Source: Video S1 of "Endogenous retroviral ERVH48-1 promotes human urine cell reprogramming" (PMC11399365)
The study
The authors reprogram human urine cells into induced pluripotent stem cells (iPSCs) with or without added ERVH48-1, a protein-coding endogenous retrovirus gene, then test the quality of the resulting lines, including their ability to form neural, heart muscle and lung progenitor cells in culture.

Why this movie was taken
It belongs to the test of mesoderm potential. This file is the reference line, H1 human embryonic stem cells, not reprogrammed and without added ERVH48-1; four companion movies show the iPSC lines. Cells were grown as a monolayer and directed toward cardiomyocytes in RPMI medium with CHIR99021 and then IWP2, followed by maintenance medium from day 7. Filming was probably around day 15, but the caption does not give the day. Single panel, apparently unlabelled transmitted-light imaging; no fluorescent marker is mentioned. The blue circle and cross in the centre appear to be a software overlay, not part of the sample. Frame interval, playback speed and scale are not given.

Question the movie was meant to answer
Do the differentiated H1 cells show any spontaneous activity in culture, and if so, where in the field and with what timing?

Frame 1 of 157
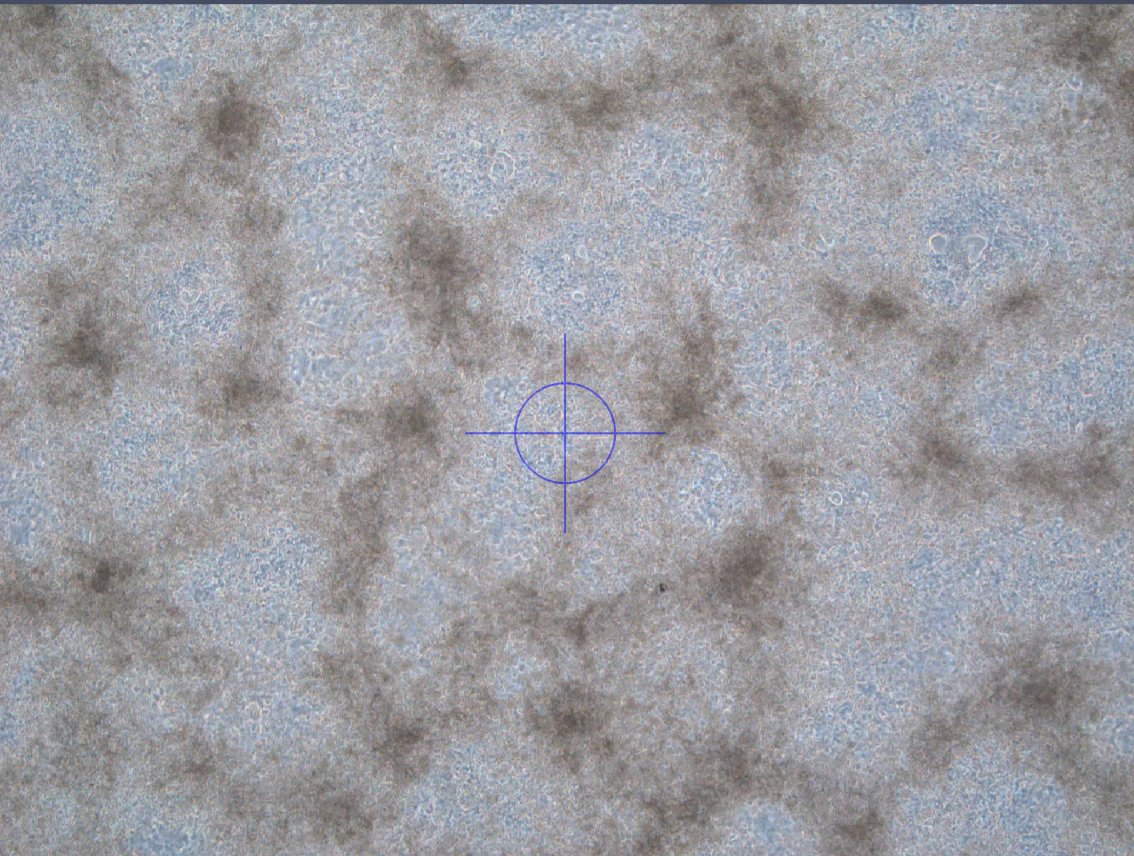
The H1 embryonic stem cells here have been pushed through early heart development in a dish. CHIR99021 inhibits GSK3 and so activates Wnt signalling, which drives pluripotent cells into mesoderm; IWP2 then blocks Wnt secretion, which favours cardiac fate. In other work, cells treated this way assemble sarcomeres and begin beating by about the second week. Each beat starts with spontaneous depolarisation, from membrane currents and calcium cycling in the sarcoplasmic reticulum. Calcium entering through L-type channels triggers further release, and myosin pulls on actin. Gap junctions pass the depolarisation between neighbours, so a connected sheet can contract together even if only a few cells set the pace.

The culture is now a confluent sheet that has reorganised into dense, multilayered ridges and knots, which scatter or absorb more light, linked around thinner, flatter areas where cell outlines show. Such networks are typical of cardiac monolayers, in which contractile cells probably gather and pull the tissue into strands, but without a marker the ridges could also contain stromal or other mesodermal cells. One still cannot show contraction. The test is whether tissue shortens and relaxes repeatedly, and whether separate ridges do so together, in sequence or independently.

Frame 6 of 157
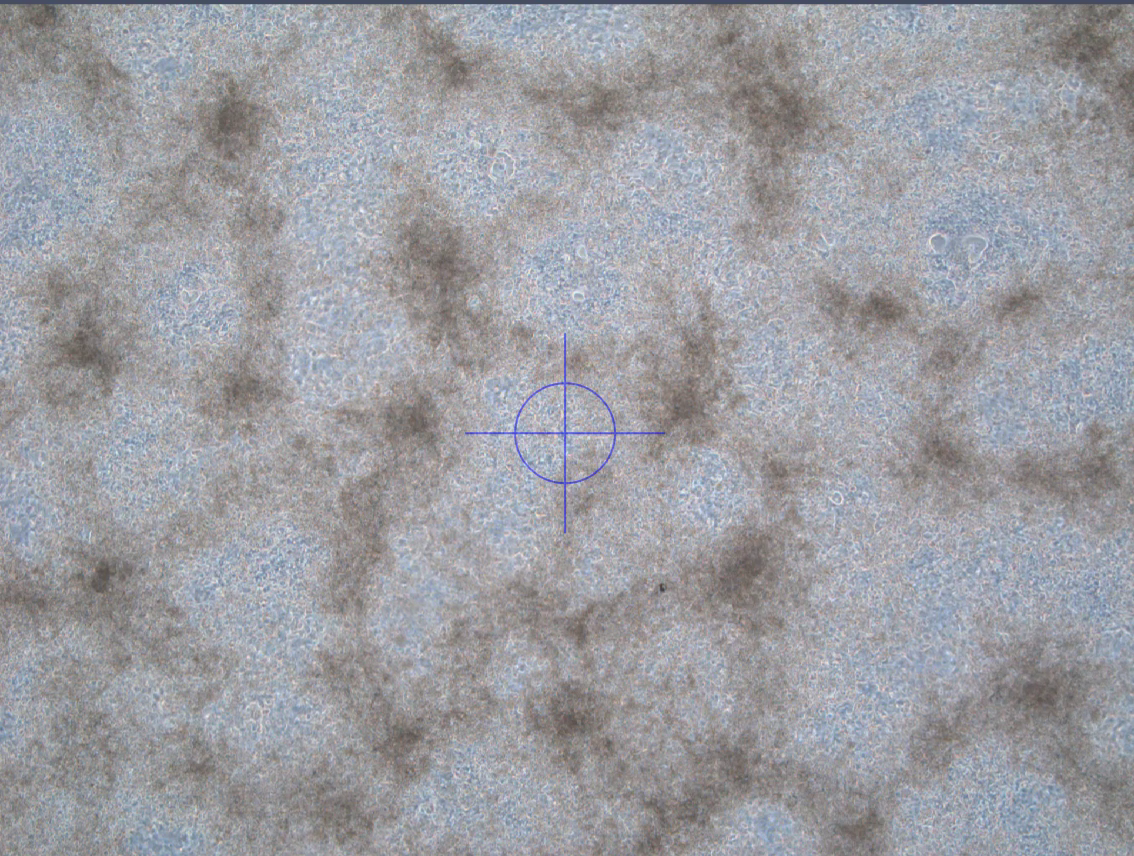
A contraction is entering the sheet from the corner beyond the paired round cells. By frame 4 the cells nearest that corner draw together, and the paired cells are pulled slightly toward it, then start back by frame 6. The shift is tiny, only a small fraction of one cell's width, and tissue farther in has not yet joined. Movement that starts at one edge and spreads to neighbours fits an active tissue response, because a shift of the dish or of focus would affect every region together. Cardiomyocytes depolarising and shortening in turn are the likely cause, and cells just ahead are probably being pulled before they shorten themselves.

The thin area with the looped cell outline, at the opposite side of the sheet, does something different. Its cells begin the movie displaced away from the entry corner and creep back toward it over these frames. This looks like slow elastic recovery after an earlier beat that passed before filming began, as calcium is pumped back into the sarcoplasmic reticulum and junctions and matrix restore resting length. So different regions are already at different points of a cycle. One entering contraction cannot yet give a rhythm.

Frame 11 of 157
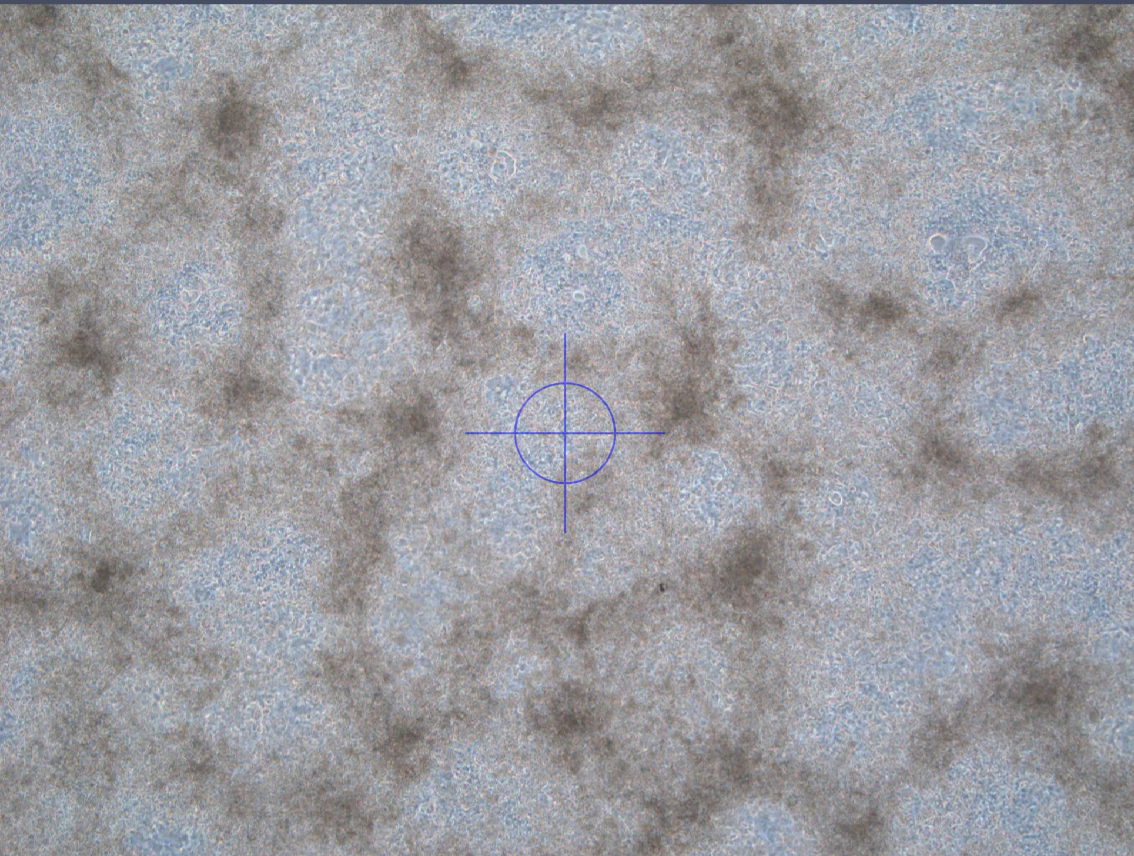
The contraction sweeps across the paired-cell half of the sheet as a nearly straight front. Tissue ahead of the front is pulled back toward it, cells along it draw closer together, and tissue behind swings the other way and then settles. The paired cells have already swung past their resting place and are returning, while by frame 11 the thin area beside the long ridge and the tissue below the centre have just begun to be pulled. The dense knots on the paired-cell side move with their neighbours, so thick tissue takes part too.

This order fits excitation handed from cell to cell, probably through gap junctions, with each cardiomyocyte shortening when its turn comes. The reversal has a simple mechanical reading: a piece of tissue is drawn first toward contracting cells on one side, then toward those on the other after the wave passes. In other hiPSC-cardiomyocyte sheets on rigid surfaces, monolayers likewise show multiphasic motion, which disappears when they are detached (PMC9299844). A relay of mechanical stretch could also contribute, and without a calcium or voltage signal the two cannot be separated.

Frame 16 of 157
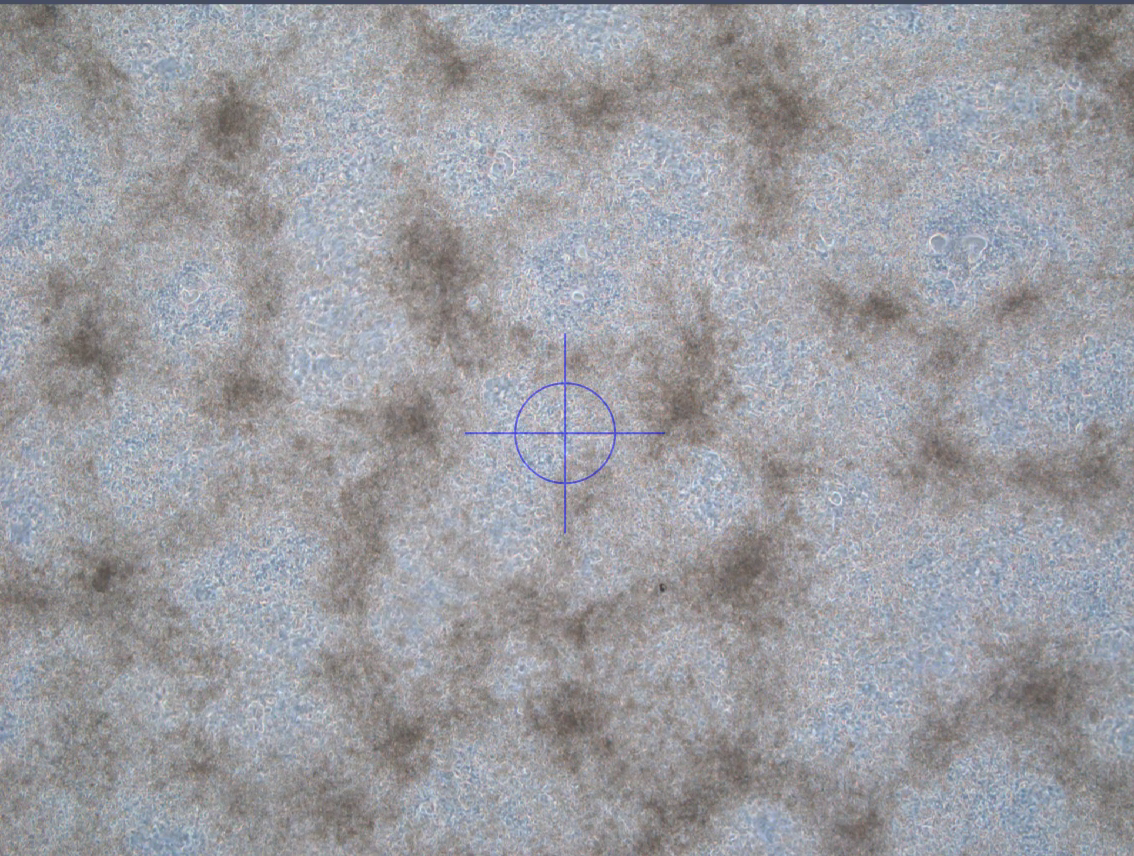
The contraction now passes through the centre and the long ridge, where the tissue moves most. The thin area above the ridge is pulled hardest around frame 13, the ridge around frame 14, and the thin area with the looped cell by frames 15–16. The first of these has already reversed by frame 16 while the looped-cell area is still held toward the oncoming front. Neighbouring patches draw closer by roughly half a percent, which is probably an underestimate of what single cells do, because active and passive tissue are averaged together.

The ordered delay fits cardiomyocytes that are excited in sequence: calcium enters, the sarcoplasmic reticulum releases more, myosin pulls on actin, and the current passes on. The long ridge neither blocks nor visibly diverts the front, so it is probably coupled to the thin tissue on both sides, electrically or at least mechanically. Larger movement here than on the paired-cell side could reflect stronger or more numerous cardiomyocytes, or looser attachment to the dish. The paired cells are settling back toward rest, so their quiet at this moment reflects a different phase, since they moved earlier.

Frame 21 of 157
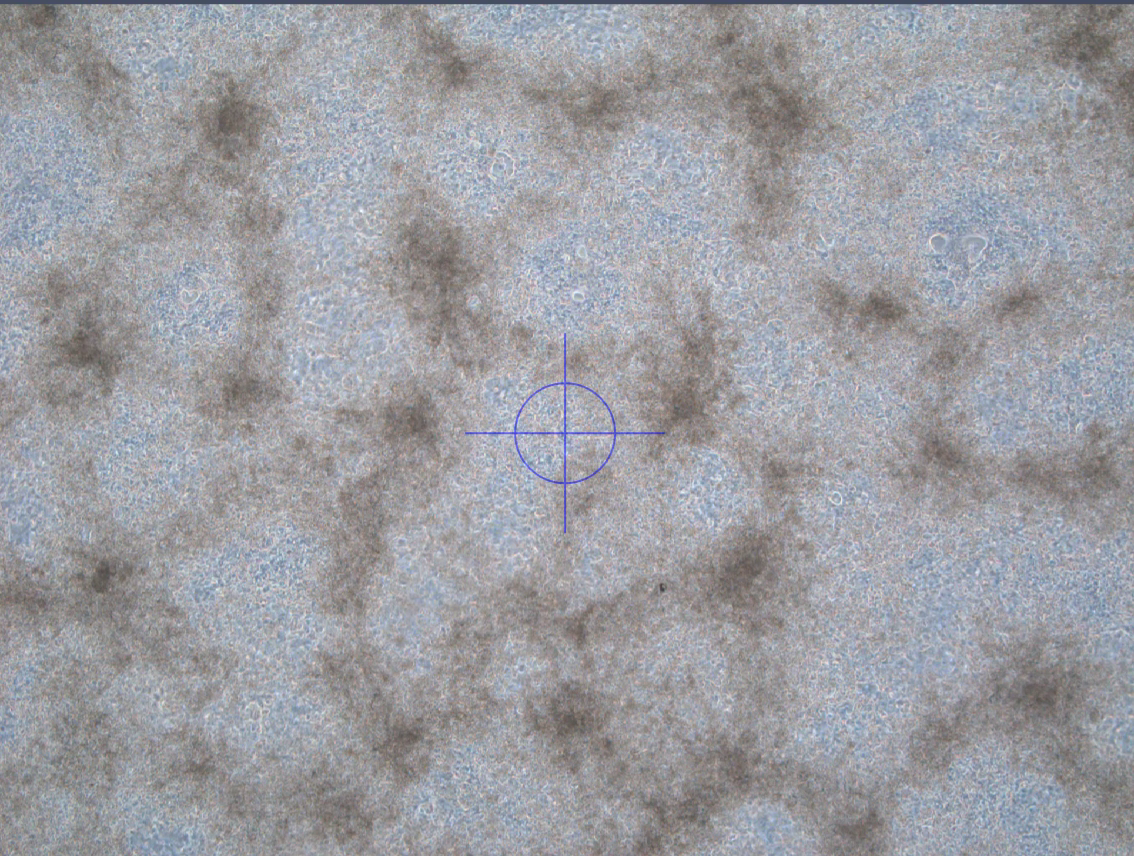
The contraction leaves the sheet through the thin area with the looped cell, completing one passage. Cells there stay pulled toward the centre until about frame 17, then swing back and overshoot away from it by frame 21. The long ridge has already made this swing and begins to creep back. On the paired-cell side the tissue is almost still.

The swing of each region probably combines its own relaxation, as SERCA clears calcium and myosin releases actin, with a pull from cells farther along that are still shortening. The slower creep back to the resting position then fits elastic recovery of matrix, junctions and dish attachments. From entry beyond the paired cells to exit here the front has taken nearly twenty frames, so the two sides beat far out of step although the wave joins them. Such an orderly delay points to propagation from one side, with the starting point outside the field; independent local clusters would not be expected to line up this way. Whether another wave follows, and after how long, is not yet shown.

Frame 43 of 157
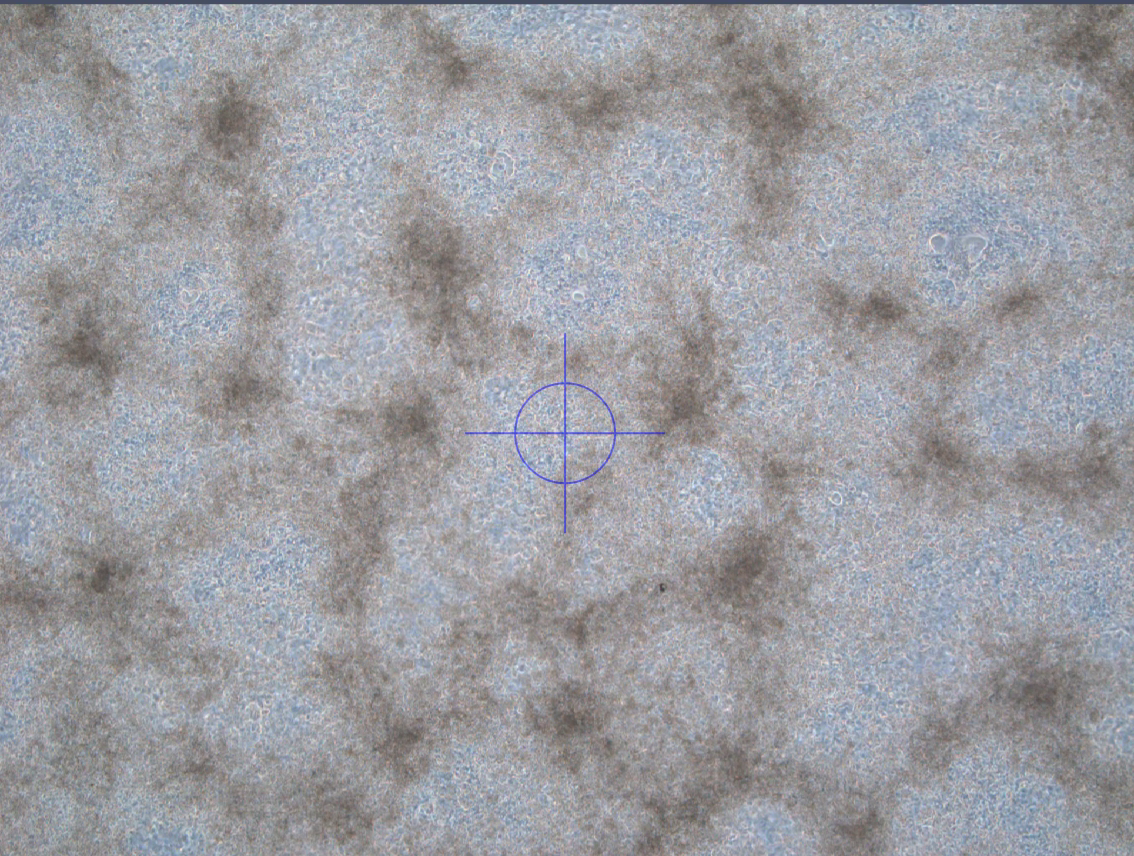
A second contraction crosses the whole sheet along the same path. It enters beyond the paired cells at about frame 24, reaches the centre near frame 34 and leaves through the looped-cell thin area by about frame 43. The first passed the centre near frame 13, so the tissue waited about 20 frames between beats. Front direction and speed match the first passage, which makes this a repeated beat.

Repeating path and interval suggest that one pacing site or circuit outside the field drives this tissue. In a pacemaker site, membrane currents and calcium cycling would bring cells back to threshold after each rest, and the cells in view would follow through gap junctions. A wave circulating around a loop outside the field would look the same from here. The ridges, strands and thin areas keep their layout because the interval starts and ends near the same stage of the cycle and each region returns to its resting position. That return means relaxation is nearly complete between beats, with junctions and dish attachments restoring the shape.

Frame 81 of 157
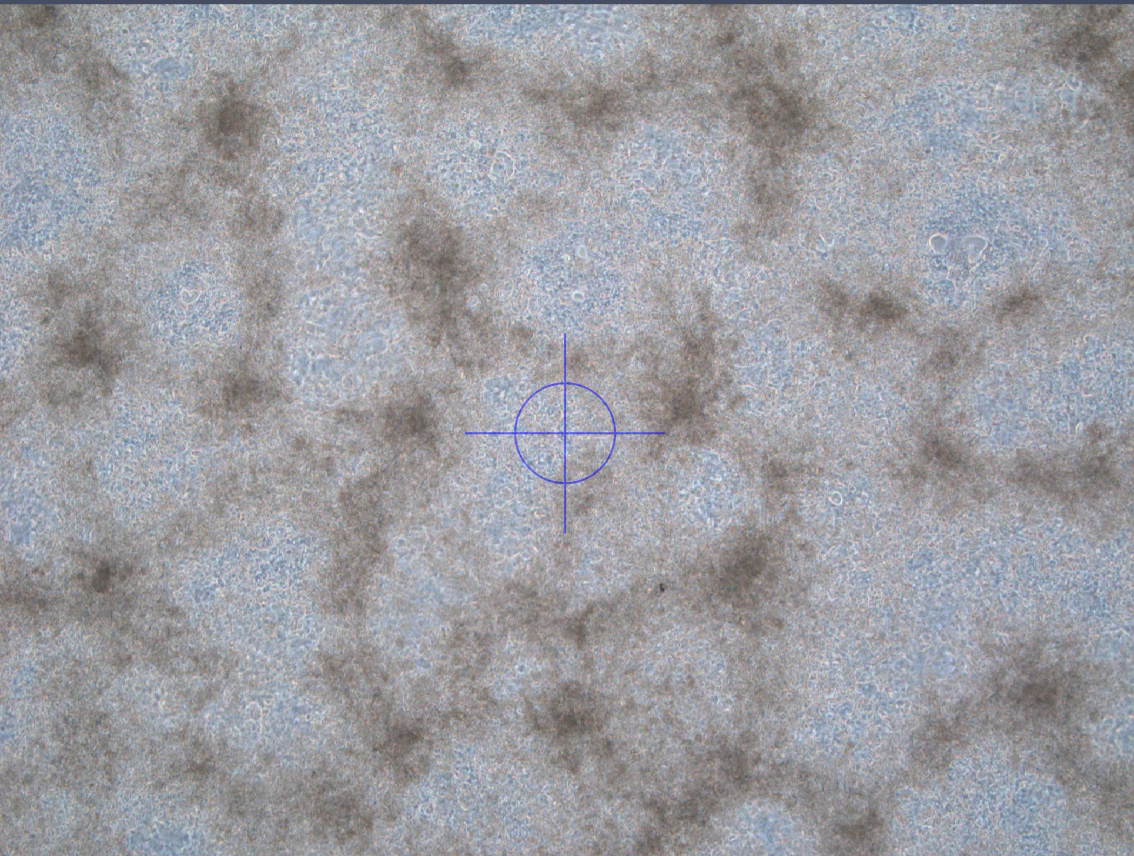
The sheet beats twice more over this stretch. A third contraction enters beyond the paired cells around frame 45, passes the centre near 54 and leaves by about 64. The fourth enters almost at once, passes the centre near 75 and is in the looped-cell thin area at frame 81. Both follow the earlier direction, and the interval stays close to 20.5 frames.

As one contraction exits, the next enters, so the sheet as a whole has little shared rest even though each patch rests for much of its own cycle. Distance between successive fronts is therefore only a little more than the width of the field. That spacing is set by conduction speed and beat interval together, so slow conduction, as expected of immature cardiomyocytes with few or poorly placed gap junctions, or a fast beat could both produce it.

The resting architecture does not change and no contracture builds up. With every patch returning to its place, calcium removal and cross-bridge release appear to keep pace with this rhythm.

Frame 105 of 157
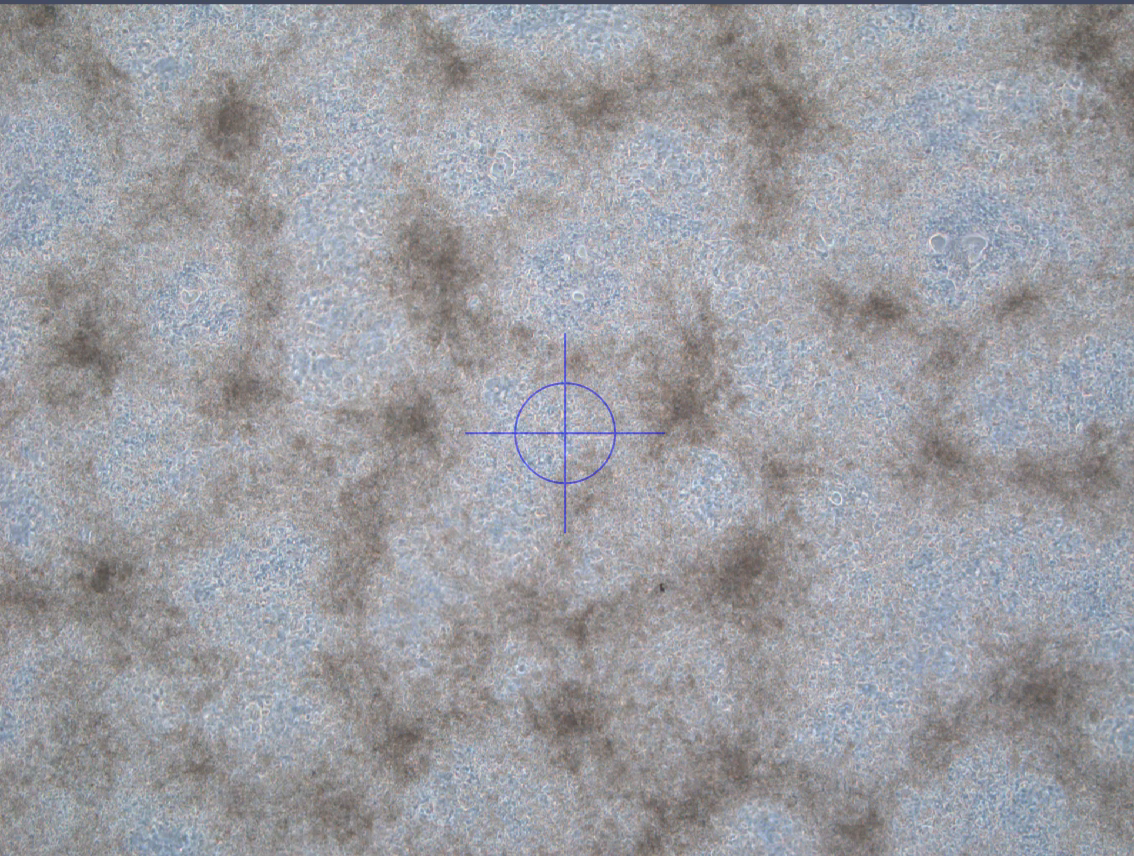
The fourth contraction leaves through the looped-cell thin area and a fifth crosses behind it, entering beyond the paired cells near frame 86, passing the centre near 95 and leaving at about 105. The sequence is unchanged: paired-cell side, centre, long ridge, looped-cell area. The same tissue leads and the same tissue follows, so no competing pacing site takes over within the field, and no region drops a beat.

Reliable one-to-one following means that cells along the path recover excitability before the next wave, with sodium and calcium channels ready again and diastolic calcium low enough for myosin to release actin. Failure of either would be expected to leave missed beats, alternating strong and weak beats, or strands that progressively shorten, and none is evident. Knots and strands keep their resting spacing and no gap opens, so junctions and dish attachments withstand the repeated pulling. Coupling could be partly mechanical, and the pattern does not show which cells are cardiac.

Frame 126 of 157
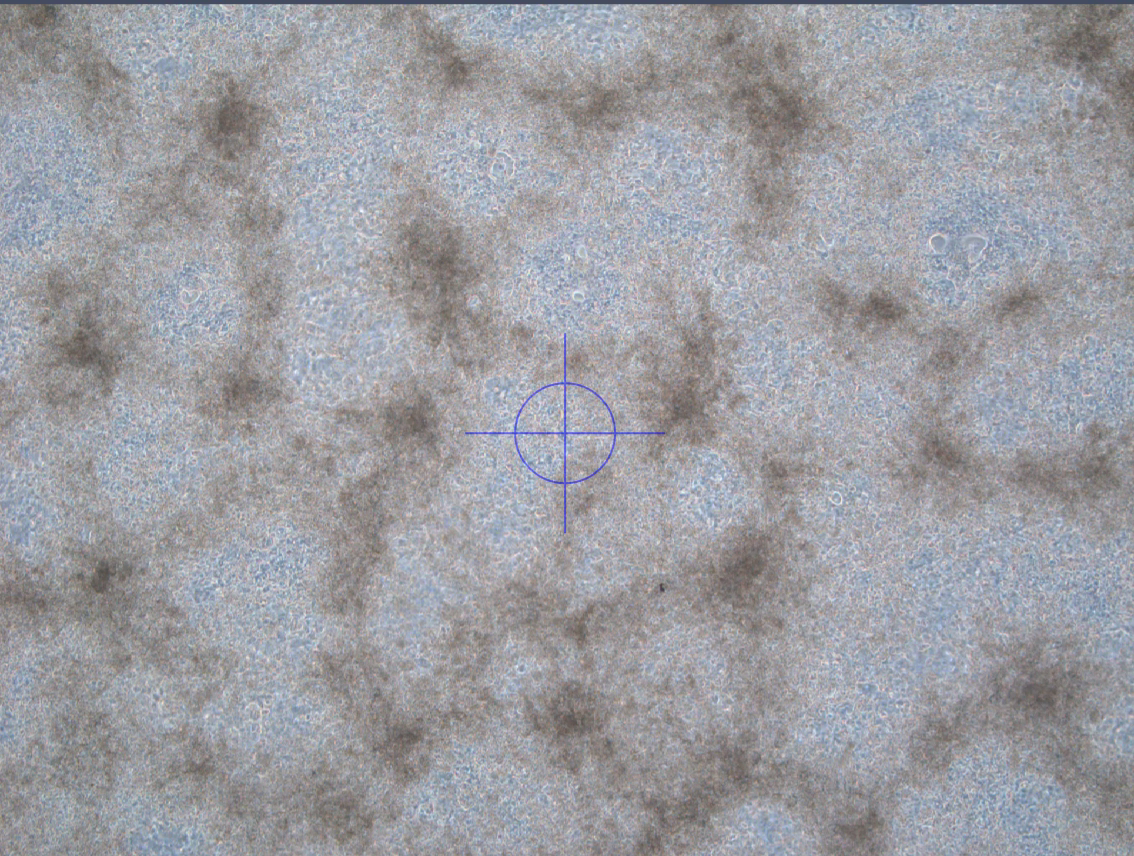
A sixth contraction makes the full crossing, entering beyond the paired cells near frame 106, passing the centre near 116 and leaving through the looped-cell thin area by about 126. The interval begins and ends at nearly the same stage of the cycle, so the tissue looks alike at both ends although a whole beat has passed between them. Movement is again largest in the thin area above the long ridge, below the centre and in the looped-cell area, and smaller on the paired-cell side.

Each contraction is undone before the next arrives, so repeated loading leaves no lasting shortening. That requires enough ATP to detach myosin from actin and to drive SERCA calcium uptake; failure of either would favour contracture, which is not seen. Unequal movement between regions could mean different numbers of contractile cells, different alignment, or different grip on the dish. Small displacement need not mean weak force, because a firmly attached sheet can pull hard and move little.

